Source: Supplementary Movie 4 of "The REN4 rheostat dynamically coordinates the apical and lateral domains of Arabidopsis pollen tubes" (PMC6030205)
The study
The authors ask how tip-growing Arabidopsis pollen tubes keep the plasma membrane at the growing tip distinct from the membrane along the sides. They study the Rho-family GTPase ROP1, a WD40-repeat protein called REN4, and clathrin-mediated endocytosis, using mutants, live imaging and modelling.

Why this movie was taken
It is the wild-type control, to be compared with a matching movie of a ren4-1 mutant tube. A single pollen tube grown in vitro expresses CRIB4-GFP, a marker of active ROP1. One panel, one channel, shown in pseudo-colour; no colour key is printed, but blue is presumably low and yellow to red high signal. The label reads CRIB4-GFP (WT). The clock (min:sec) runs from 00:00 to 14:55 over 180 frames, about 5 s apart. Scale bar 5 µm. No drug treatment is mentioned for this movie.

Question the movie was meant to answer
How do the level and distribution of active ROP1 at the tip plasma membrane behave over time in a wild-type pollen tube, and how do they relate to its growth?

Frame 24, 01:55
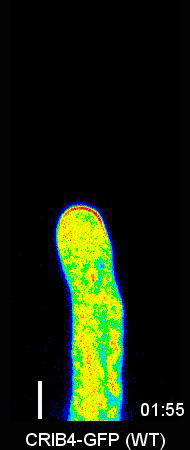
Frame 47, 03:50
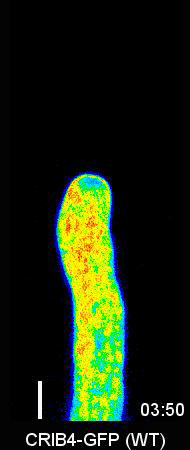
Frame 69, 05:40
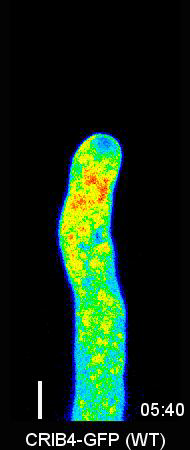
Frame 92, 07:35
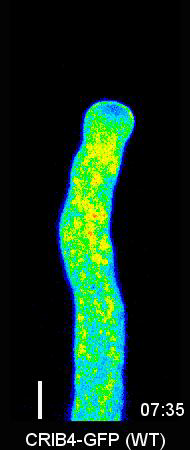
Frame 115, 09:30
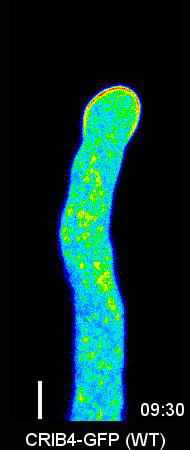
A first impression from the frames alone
The tube runs a similar stall-to-burst sequence twice: a flank-extended cap collapses abruptly, a right-biased cap re-forms and fades slowly, and a burst begins about 2.3 min after the collapse. Frames and notes: near 00:20-00:25 CRIB4-GFP reaches down the left flank and is gone by 00:30. A new cap then forms, leans to the right shoulder and fades gradually, and growth climbs from about 02:50. Near 10:10-10:25 the line again runs down the left flank and collapses by 10:30. A right-biased cap re-forms by 10:40, fades from 12:30, and growth quickens by about 12:50. Collapse to acceleration is about 140 s both times, with the two collapses about 10 min apart. The background does not mention a slow two-step programme. Inference: a slow variable such as vesicle stock, wall state or inhibitor level may need one reset and one second cap before growth can restart. This is a pattern found afterwards in two cycles, the first already under way at the start, and the second cap lasted longer.

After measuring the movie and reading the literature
Growth-signal cap blinks off, then returns, before growth
In both stalls of one pollen tube the membrane patch of growth signal abruptly vanished and returned within about 10-15 seconds, but the proposed fixed 140-second wait before growth restarted did not hold up, and a second tube showed several such blinks in one slow phase.

The fixed delay failed first. The first reader proposed that each stall ends by the same timed sequence: a flank-spread cap of active ROP1 collapses, a right-leaning cap re-forms, and growth starts 140 s after the collapse. At 7 of 7 growth thresholds the second lag is 30-60 s longer than the first, from 65 against 125 s to 150 against 180 s. A shuffled-event test cannot be run on two cycles of one tube, the first of which began before the recording.

The collapses themselves are real, in 2 of 2 stalls. Membrane contrast falls from about 2.1 to 0.4 by 30 s and from 2.1 to 0.5 by 630 s, while shank brightness and edge sharpness stay steady. The cap is back in 10-15 s, dips again partially at 45 and 650-655 s, and leans right afterwards in both cycles. Before the second collapse it covered both flanks, not just the left.

Other tubes argue against a single reset. Movie 2, same marker, has three collapses below 30% of the preceding cap, about 13 s apart in one slow phase, all re-forming. The ren4-1 tube has none in 145 slow frames yet reaches 1 um/min twice. I therefore prefer a repeatable loss-and-rebuild cycle of the cap, at about 60%.

Several measurements go against that reading. This tube is not continuously flickering: its cap is steady for over a minute before 620 s and has no deep trough from 665 to 780 s. Coarse sampling is not the reason, because Movie 2 thinned to 5 s still shows 3-5 events. Movie 2's deep collapses also sit late in its slow phase, with speed rising about 40-65 s later, so a loose link between collapse and regrowth survives. Faint-cap dips occur during fast growth too.

What causes the loss, and whether it affects growth, is untested. The paper already offers a cause: the spread cap meets REN4 and both are endocytosed, with recurring cycles in its model. It plots this very tube, including the sharp drop and partial recovery, but stops before the second burst, and reports less dynamic ROP1 in ren4-1. Rapid calcium spikes at growth arrest are also known.

What is left as new is small: the quick return and minutes-long persistence of the cap before regrowth, in two cycles of one tube. One-second imaging of CRIB4-GFP with a calcium sensor in many wild-type and ren4-1 tubes, testing collapse-to-burst delays against shuffled times, would decide it.

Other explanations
(1) Slow programme of one reset plus one second cap with fixed delay (the reader's). For: collapse, right-biased second cap, burst in 2 of 2. Against: lags differ at 7 of 7 thresholds; Movie 2 has 3-8 events in one slow phase; ren4-1 has 2 rises without collapse. About 7%. A looser version, collapse helps permit regrowth 1-3 min later: about 20%; 2 of 2 here and compatible with Movie 2, untested causally.
(2) The paper's mechanism, spread cap meets REN4 and both are endocytosed, as the cause of each collapse. For: flank spread before both collapses; 0 events in the ren4-1 tube; the paper's model repeats spread-and-removal cycles (Fig. 6d); Movie 1 REN4 lost at 350-380 s with growth about 0.7 um/min near 460 s. Against: CRIB4 returns in 10-15 s and persists for minutes. Not exclusive with the best explanation; about 40% as cause, untested.
(3) Ca2+ spike removes the cap. For: Arabidopsis tubes spike Ca2+ at arrest. Against: no Ca2+ signal here. Cannot be tested.
(4) Bright cytoplasm entering the apex masks contrast. For: sub-membrane signal 2.70 -> 3.56 at 625-630 s. Against: membrane signal itself falls 4.96 -> 4.01 and 5.47 -> 4.15. Contributes, not sufficient.
(5) Focus or brightness artefact. Against: steady shank and edge. About 5%.

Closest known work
Nearest, opened: PMC6030205 (the source). Same: this tube and marker, sharp drop and partial recovery plotted, loss of a spread cap, recurring cycles in the model, less dynamic ROP1 in ren4-1. Left as new: only the timing detail, that the cap returns within 10-15 s and persists for minutes before regrowth (2 of 2 cycles, one tube).
PMC5853864 (opened by passages): fast, high-amplitude Ca2+ spikes at growth arrest in Arabidopsis. Same: fast tip pulses when growth is slow. Differs: Ca2+, not ROP1.
PMC5698331 (opened by passages): CRIB4-GFP with feedback and exocytosis model; guidance rather than stalls. It cites Hwang et al. 2005 on oscillatory ROP activation leading growth, which was not reachable.
PMC9175011, PMC7464287: abstracts only: ROP1 and Cdc42 feedback or oscillation models.

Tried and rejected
First decode (magenta step, single-pixel maxima) was noisy; redone. Movie 1 first crop cut off the tip; redone. Local-median dip rule fires often in fast growth, so replaced by a drop-and-recover rule with a cap-strength floor. My earlier idea that coarse 5 s sampling hides flicker in Movie 4 was tested by resampling Movie 2 and did not hold. My earlier use of Movie 2's printed clock was wrong by about two-fold. The ren4-1 close-up missed the tip, not used. Movie 2's dip rates come from direct green signal, not the pseudo-colour scale, and it may saturate, so depths are compared only as fractions. Not possible: shuffled-delay test (n=2), more wild-type tubes, Ca2+ or REN4 in this tube.

